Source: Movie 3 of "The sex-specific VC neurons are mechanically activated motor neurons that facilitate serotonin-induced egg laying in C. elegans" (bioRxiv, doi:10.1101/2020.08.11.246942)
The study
The authors block, silence or stimulate cells of the egg-laying circuit in adult hermaphrodite C. elegans (HSN neurons, VC neurons, vulval muscles) and record calcium and behaviour, to learn what the VC motor neurons do.

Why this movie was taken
It shows vulval muscle calcium in a freely behaving adult, about 24 h after late L4, whose VC neurons express tetanus toxin, which blocks their transmitter and neuropeptide release. The recording is from an egg-laying active state. The vulval muscles express GCaMP5 (calcium sensor) and mCherry (reference); the GCaMP5:mCherry ratio is shown in false colour from blue (low calcium) to red (high calcium). Single panel, lateral focal plane, 20X objective; labels in the opening frame mark the anterior and posterior vulval muscles. Fluorescence was captured at 20 Hz; playback speed is not stated, many frames are repeats, and no clock or scale bar is seen in the first and last frames.

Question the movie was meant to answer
How do calcium and the shape and position of the vulval muscles behave over time when VC transmitter release is blocked?

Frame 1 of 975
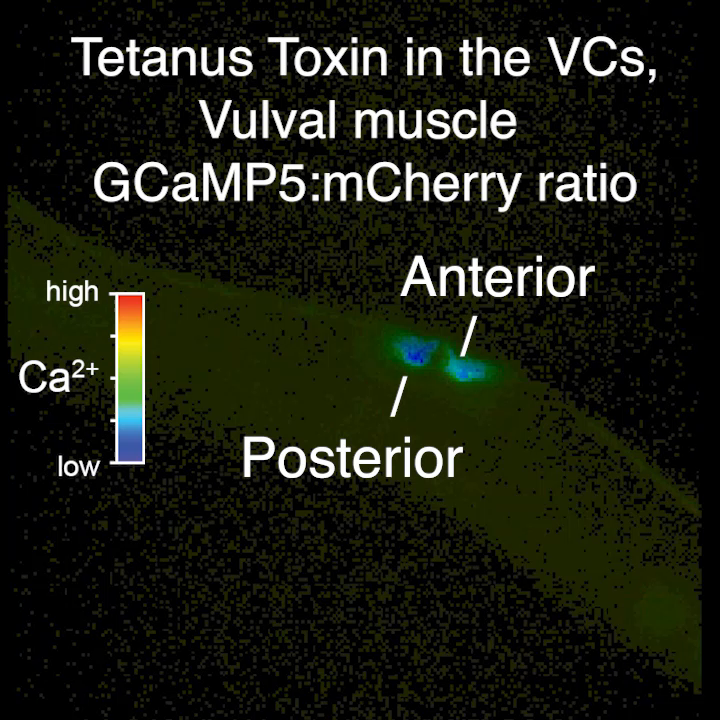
The vulval muscles are at rest here: both the anterior and posterior groups report low calcium, the anterior slightly higher, and they lie as two compact, separate patches along the ventral body wall, on either side of where the vulval slit should be. Nothing suggests a contraction or an egg passing.

Each group contains vm1 and vm2 cells, which pull the vulval lips apart. From other work, HSN neurons release serotonin and neuropeptides that make these muscles excitable and start active states lasting a few minutes. Within such a state, calcium transients recur in step with locomotion; many give only weak twitches, while strong, coordinated anterior and posterior transients open the vulva and expel eggs. The cholinergic VC neurons, chiefly VC4 and VC5, synapse on vm2 and are active around egg laying, but what their output contributes is less clear.

Tetanus toxin cleaves synaptobrevin, so the VCs here should still be excitable but unable to release transmitter. The test is whether muscle calcium can still rise, spread to both groups, and be turned into full contraction. Because GCaMP5 is divided by mCherry, a ratio change should mostly report calcium rather than muscle movement. This low ratio probably marks a gap between transients, since the recording comes from an active state.

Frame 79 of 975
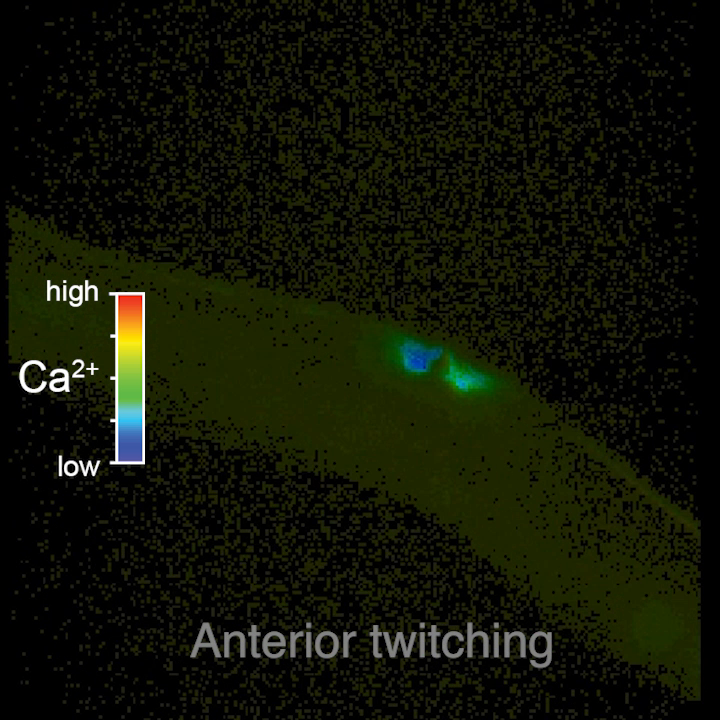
The anterior vulval muscles have begun a small calcium transient of their own, while the posterior group stays near rest. The anterior GCaMP5:mCherry ratio has climbed from low to low-intermediate, and the authors' caption calls this anterior twitching. The anterior group has hardly shortened yet, so calcium is rising before any clear contraction. The two groups keep their spacing, and no egg emerges.

So at least part of the muscle can still raise calcium with VC release blocked. The drive is probably residual: HSN-dependent excitability plus acetylcholine from VA/VB body motor neurons, which in other work contact vm1 and could time twitches to the body bend (PMC5142809). Confinement to one side suggests that the excitation has not recruited the posterior muscles, but one-sided twitches also occur in normal animals, so this alone does not show a VC defect. The opening image was held still until just before this rise, so its speed cannot be read.

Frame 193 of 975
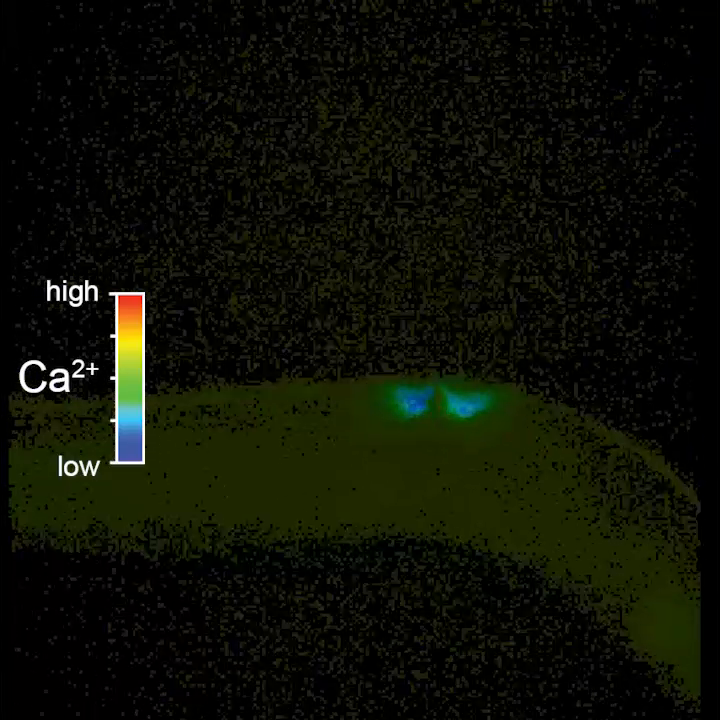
The anterior vulval muscles completed a strong transient that stayed on their side. The small rise noted earlier was only its onset: their GCaMP5:mCherry ratio climbed near the top of the scale, highest beside the vulval slit, and the patch bunched toward the slit, consistent with a twitch. The posterior group rose only slightly. The ratio then fell more slowly than it rose, and both groups are now back at low calcium, separate, with no egg laid.

The anterior muscles can therefore load heavily with calcium without VC release, but here the excitation did not recruit the posterior group. Their rise came before the ventral side at the vulva became fully concave, and the decay continued into that bend. This fits rhythmic locomotor drive, probably from body motor neurons, though one cycle cannot establish it. Weaker vm2 recruitment without VC output could explain the confinement, but normal animals also show one-sided twitches.

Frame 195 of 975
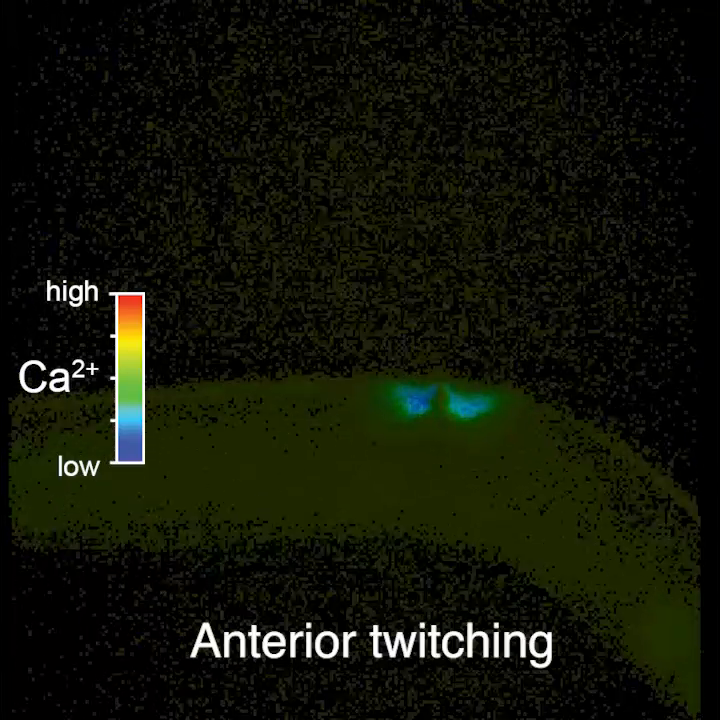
The vulval muscles are still between transients: calcium stays low in both groups, with no change beyond the flicker between neighbouring frames. The two groups remain separate on either side of the vulval slit, neither has clearly shortened, and no egg is emerging. The authors' caption "Anterior twitching" has returned, so they apparently mark another anterior event starting about here, but the GCaMP5:mCherry ratio does not yet show it.

The muscles have therefore cleared the calcium of the earlier strong transient, presumably by pumping it back into stores and out of the cell, and could be excited again. The ventral side near the vulva is now on the outside of a gentle bend, the opposite of the concave posture into which the last transient decayed. If calcium next rises as this region swings back toward concave, that would strengthen the case for locomotor drive that does not need VC release.

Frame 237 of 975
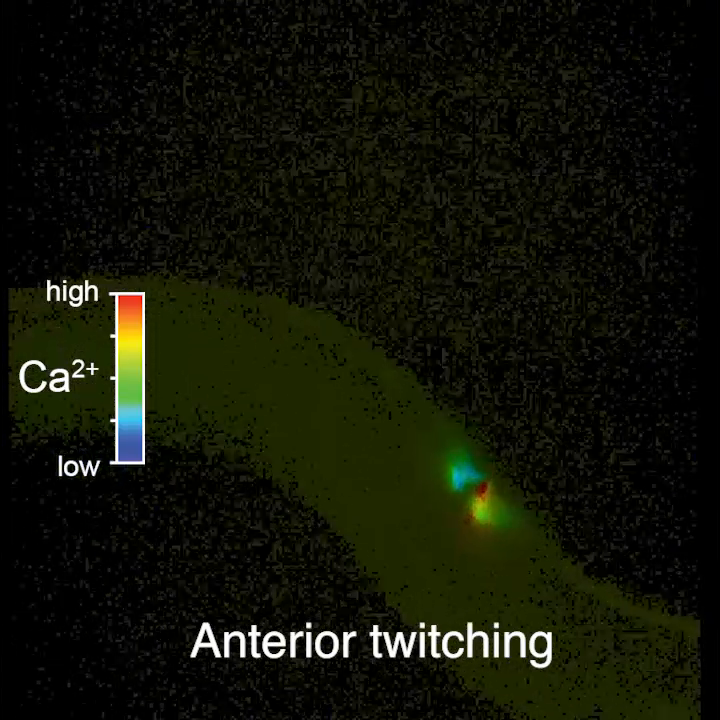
The anterior vulval muscles have fired a second strong transient that again dominates on their side. Their GCaMP5:mCherry ratio climbed quickly from rest to the top of the scale, starting beside the vulval slit, and is now falling more slowly, with that edge still high. The anterior group has bunched toward the slit, consistent with a twitch. The posterior group joined more than it did last time: it rose to about mid-scale, peaking no later than the anterior, and has since dropped to low-intermediate. Some of that signal may be blurred anterior light. No egg emerges.

Calcium rose while the ventral side at the vulva was at the crest of its convex bend and peaked just past it, still gently convex; the side is now nearly straight, with a concave bend approaching from the anterior side. This roughly meets the earlier prediction, so two events now favour locomotor drive. In normal animals vulval muscle transients likewise peak as the vulva approaches a ventral bend, probably through acetylcholine from VA/VB neurons onto vm1 (PMC5142809), although bending itself could contribute through stretch feedback. Without VC release, the muscles can therefore excite strongly and repeatedly; what is missing here is matched posterior recruitment, perhaps through vm2, though normal twitches also fail this way.

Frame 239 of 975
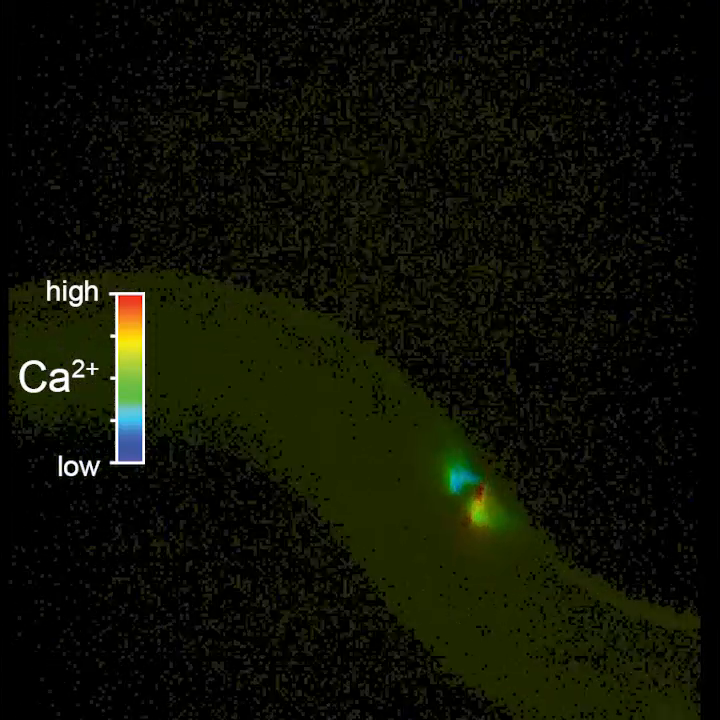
The anterior vulval muscles are still relaxing from their second, mostly one-sided transient. The GCaMP5:mCherry ratio in the body of the group has slipped perhaps slightly further toward intermediate, a change barely above the flicker between neighbouring frames, while the edge beside the vulval slit stays high. The posterior group is still at low-intermediate calcium, not yet back at rest, the two groups keep their spacing, and no egg emerges. The authors' caption has gone, so they probably treat this twitch as over even though calcium has not yet returned to rest.

That calcium is slow to leave fits clearance by pumps plus the sensor's own slow release of calcium, so the ratio probably outlasts the excitation itself. The posterior muscles show no late rise, which argues against a delayed spread from the anterior side in this cycle. The concave ventral bend is edging closer to the vulva from the anterior side, so the decay is again running into that bend, as in the first transient.

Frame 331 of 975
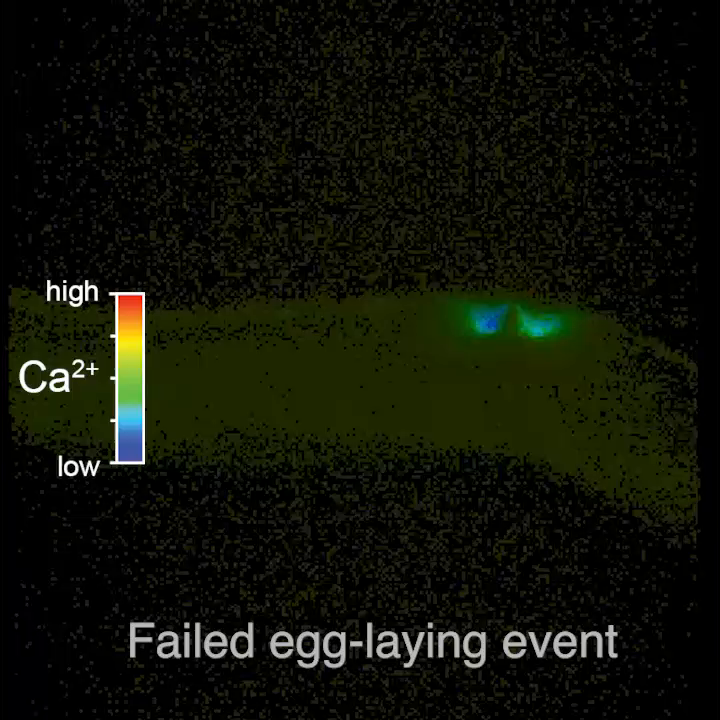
The anterior vulval muscles have finished clearing their second transient, and both groups went back to rest while the vulva passed through the concave ventral bend. The GCaMP5:mCherry ratio fell first in the anterior body, lingered beside the slit, then reached low on both sides. The anterior patch lengthened and the two groups moved apart, consistent with relaxation, helped by the ventral side straightening and then bending convex.

The anterior ratio has now edged up again to low-intermediate while the posterior group stays low, perhaps the start of a new transient. The authors' caption "Failed egg-laying event" has appeared, but no strong calcium rise, vulval opening or egg is visible yet.

The decay again ran through the concave bend, and the muscles have returned to the convex posture that preceded the second transient. Locomotor drive without VC release therefore predicts a rise as this bend unwinds. The key test is whether the posterior muscles join and whether shared calcium opens the vulva.

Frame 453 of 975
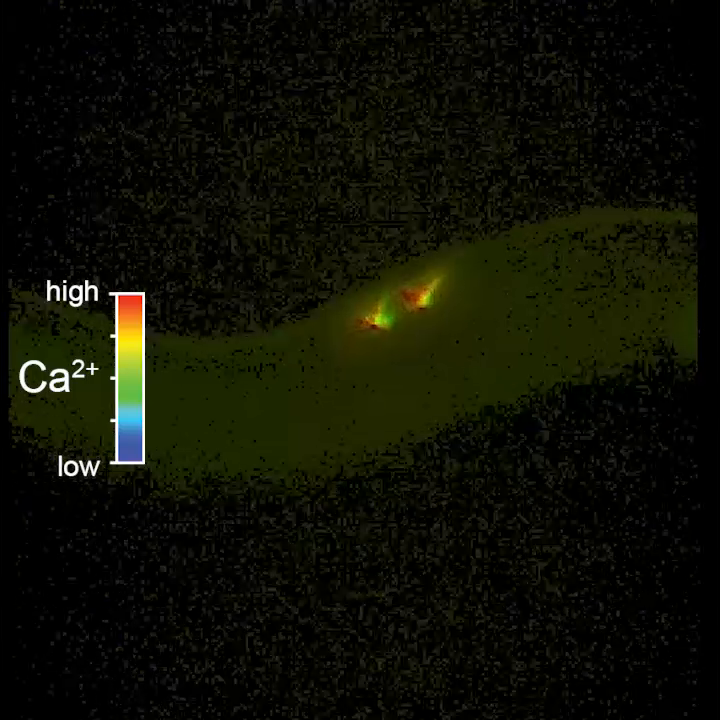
The vulval muscles have fired a full two-sided calcium transient without visibly laying an egg. The anterior group led, reaching the top of the GCaMP5:mCherry scale while the posterior was still near intermediate; the posterior then matched it. Both stayed at that ceiling, so their true peaks cannot be compared, until the ventral bend at the vulva was most concave. They are now falling together, the posterior slightly ahead, as the vulva leaves that bend.

Coordinated excitation therefore does not require VC release, which weakens my earlier suggestion that its loss explained the one-sided twitches. HSN-driven excitability, body motor neuron acetylcholine and the vm1-vm2 gap junctions (PMC3601818) could recruit both sides.

During the plateau the groups briefly moved apart, to about a third wider than at low calcium in a similar posture, although the ventral side was already turning concave. The muscles may thus have pulled the lips part of the way open. The groups then closed until they nearly touched in the deepest bend, no more widely spaced than after the twitches, and nothing emerged. The authors' caption, now gone, calls this a failure. The defect may thus lie between calcium and effective opening, perhaps in the strength, timing or persistence of vm2 contraction, though poor egg positioning could also contribute.

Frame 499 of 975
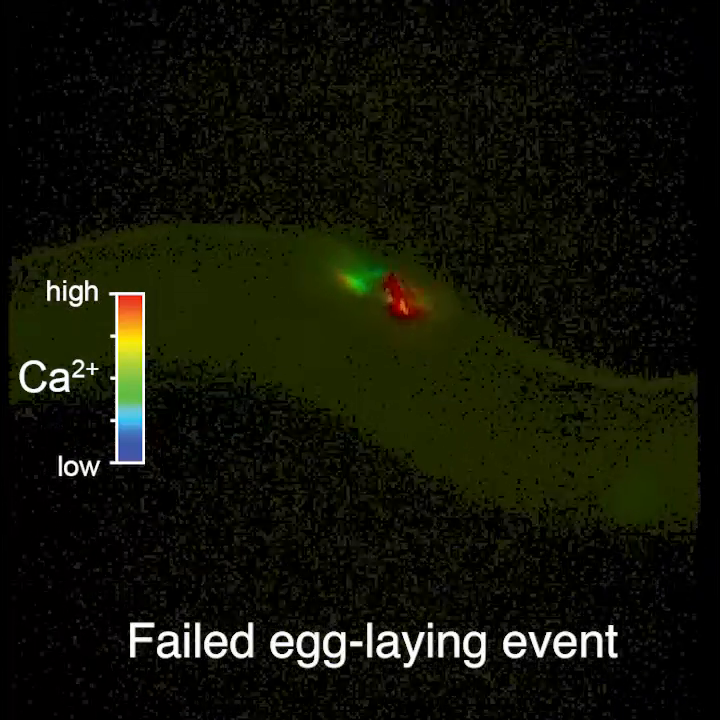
The vulval muscles have re-fired before fully clearing the previous event, with the anterior group leading again. Both groups fell to an intermediate GCaMP5:mCherry ratio while the vulva passed into the convex bend, but neither returned to the low resting level. As that bend crested and began to move on toward the tail, the anterior ratio edged up and then jumped to the top of the scale. The anterior group bunched toward the slit, while the posterior stays intermediate, with a higher ratio only toward its far tip.

This is the fourth rise to begin around the crest of a convex bend or just past it, counting both twitches and the first two-sided event, which strengthens the case for phasic locomotor drive without VC release. The raised calcium floor suggests residual calcium or sustained excitability, probably from HSN modulators or a filled uterus stretching the muscles.

The authors' caption marks another failed event, but no vulval opening or egg is visible yet. If the posterior group joins and no egg emerges, an excitation-to-opening defect becomes more likely.

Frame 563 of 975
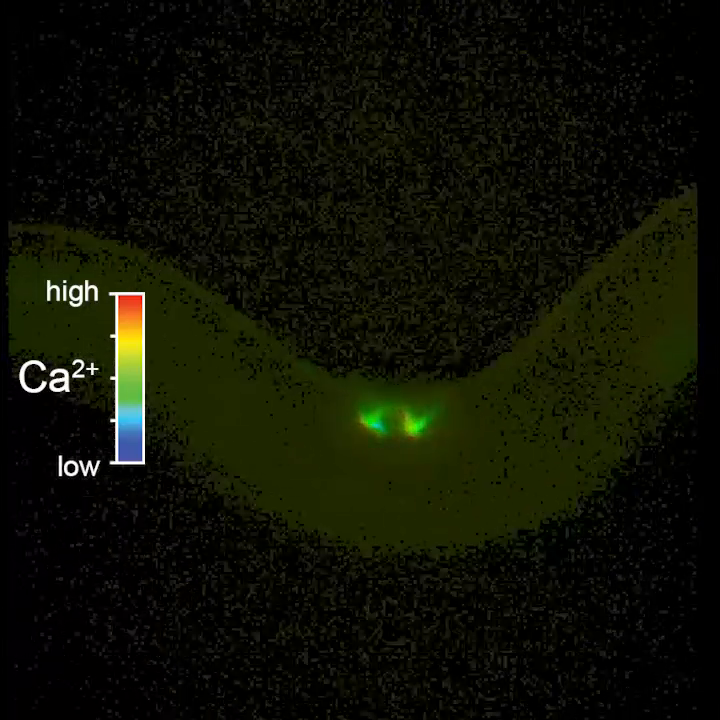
The vulval muscles have completed a second two-sided transient without visibly laying an egg. The posterior group quickly followed the anterior to the top of the GCaMP5:mCherry scale, and both stayed there only while the vulva left its convex bend. They then fell together, the posterior again slightly ahead, and are at intermediate to low-intermediate calcium in the concave bend.

The shared rise meets the test set earlier: strong bilateral excitation has now failed twice, making a defect between excitation and effective opening more likely. Without VC release, vm2 contraction may be too weak or poorly timed, though egg position cannot be seen.

Unlike in the first two-sided event, the groups never moved apart. Their spacing shrank steadily as the bend turned concave and ended where it did after the one-sided twitches, so posture explains it and no pull on the lips shows. High calcium on both sides is therefore not enough to part the muscles every time. This plateau was also much shorter and decayed on entering the concave bend, so there may have been too little time to build force; locomotion may time the onset of excitation better than its duration.

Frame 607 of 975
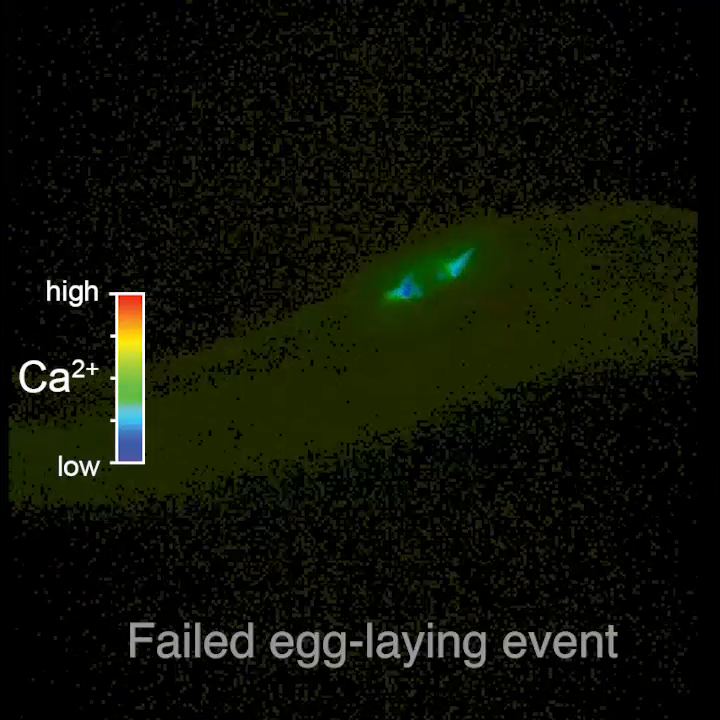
The vulval muscles are clearing the second two-sided transient and have not yet visibly begun another. Both groups' GCaMP5:mCherry ratios fell while the concave bend travelled on toward the tail. The posterior group reached low calcium first, while the anterior stayed higher, especially at its slit-facing edge, before dropping to low or low-intermediate. This lag probably reflects greater loading or longer excitation near the slit, since unequal peaks could be hidden at the scale's ceiling. No egg emerges.

Calcium is now nearer rest than before the second bilateral event, so clearance remains effective and the raised floor seen then was not a steady feature of this active state. Both groups look more extended, consistent with relaxation, although the straightening body also contributes.

The ventral side at the vulva is becoming convex, the posture that preceded earlier rises. The authors' caption announces a third failed event, so another locomotion-timed transient may be near, with VC release still blocked.

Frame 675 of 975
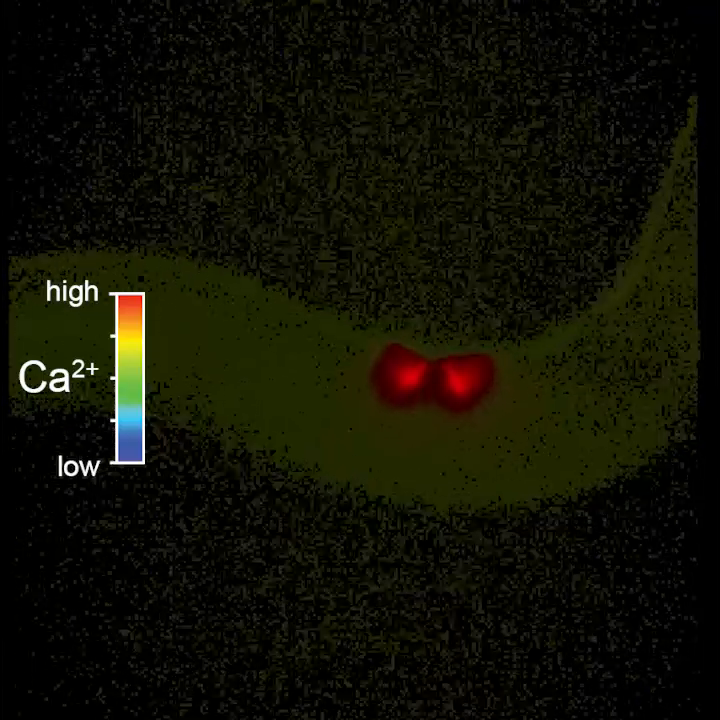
The vulval muscles have fired a third two-sided transient and are holding it, with no egg emerging. The anterior group rose first as the vulva became convex, then jumped to the top of the GCaMP5:mCherry scale at the crest of that bend. The posterior was slightly behind, its body high while its slit-facing edge was still intermediate, and it soon matched. That order gives no sign of a simple wave crossing the slit from the anterior side; shared motor drive with a short lag is as likely.

This event began near rest, so the raised calcium floor is not needed to recruit both sides. Both groups stay at the ceiling into the concave bend, where the second event was already decaying, so bending alone does not end excitation.

The groups have bunched into rounded masses and pulled apart further than in any earlier event; even now, as the ventral side turns concave, they stand about a fifth wider than that posture gives at low calcium. The muscles are probably drawing the lips partly open. Brightening can distort the patches, but the second event brightened as much with no such spread. Without VC release, strong excitation can therefore produce some opening force, yet not enough, or not at the right moment, for an egg to leave, although egg position remains unknown.

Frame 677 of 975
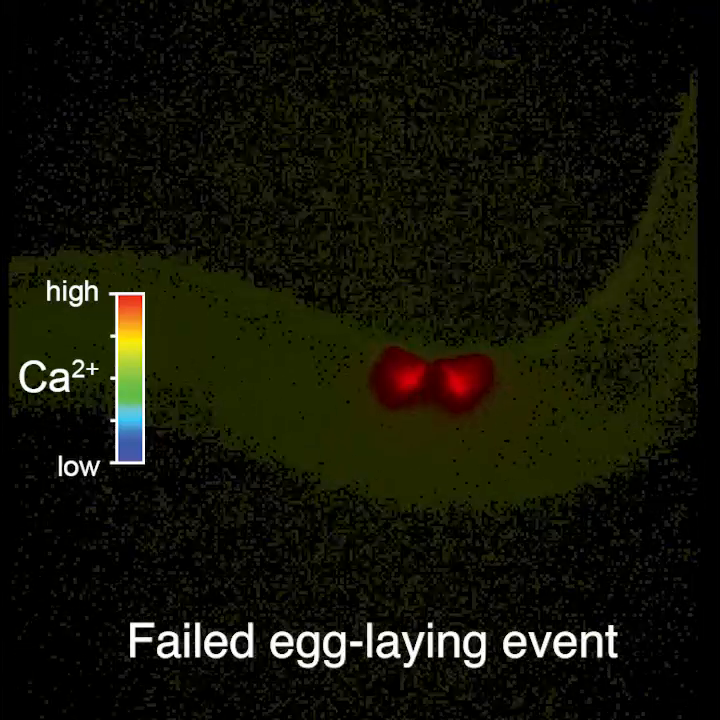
The vulval muscles are still holding the third two-sided transient, essentially unchanged: both groups stay at the top of the GCaMP5:mCherry scale, bunched and still somewhat more widely spaced than this posture alone would give, with no egg. Any further rise would be hidden at the ceiling, so this tells us only that excitation has not yet let go.

The authors' caption "Failed egg-laying event" has returned after a gap, with no fall in calcium between. They may be starting a fourth event here, perhaps because a new bout of drive arrives before the muscles relax, or marking it ahead of the calcium rise, as their captions did earlier. If calcium falls and then climbs again as the vulva leaves its next convex bend, the caption was early; if it stays high through that bend, excitation is probably being sustained across locomotor cycles without VC release.

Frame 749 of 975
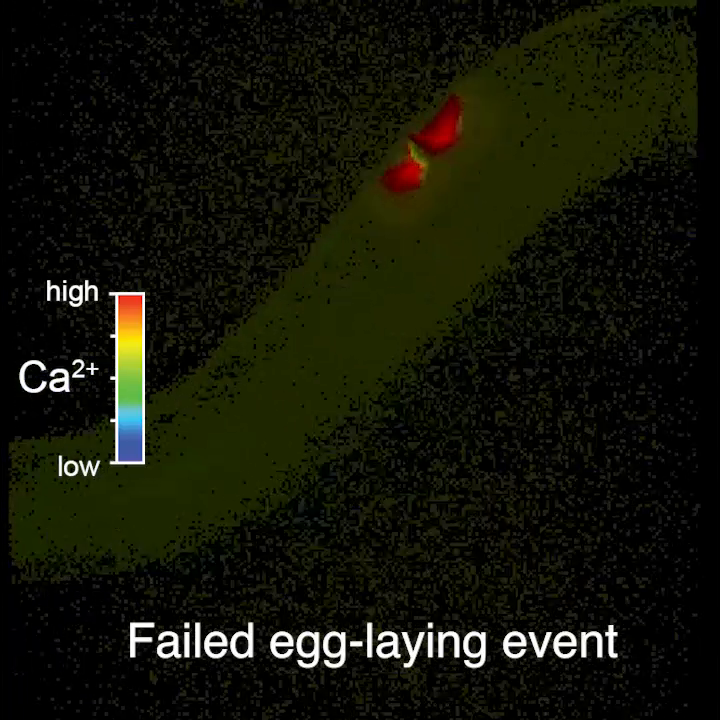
The vulval muscles held their third two-sided transient all the way through the concave bend and are only now starting to let go, still with no egg emerging. Both groups' bodies stay at the top of the GCaMP5:mCherry scale, but the tissue facing the slit, mostly on the posterior side, has dropped to intermediate. The patches have also dimmed and shrunk, so calcium is probably falling beneath the scale's ceiling, though a focus shift could contribute.

In earlier transients the anterior slit edge cleared last, so that delay is not a fixed property of these muscles.

Within the concave bend the groups did not close up as they did in the twitches and the second two-sided event. They stayed roughly a third wider apart than that posture gives at low calcium, with small outward tugs and returns, which fits a sustained but incomplete pull on the lips. Their spacing is now close to what a straightening body alone would give, as expected if that pull is fading. Excitation has outlasted a locomotor phase that ended the second event, so without VC release strong drive can be prolonged and can part the muscles somewhat, yet still fail to expel an egg. Whether it bridges the coming convex bend remains open.

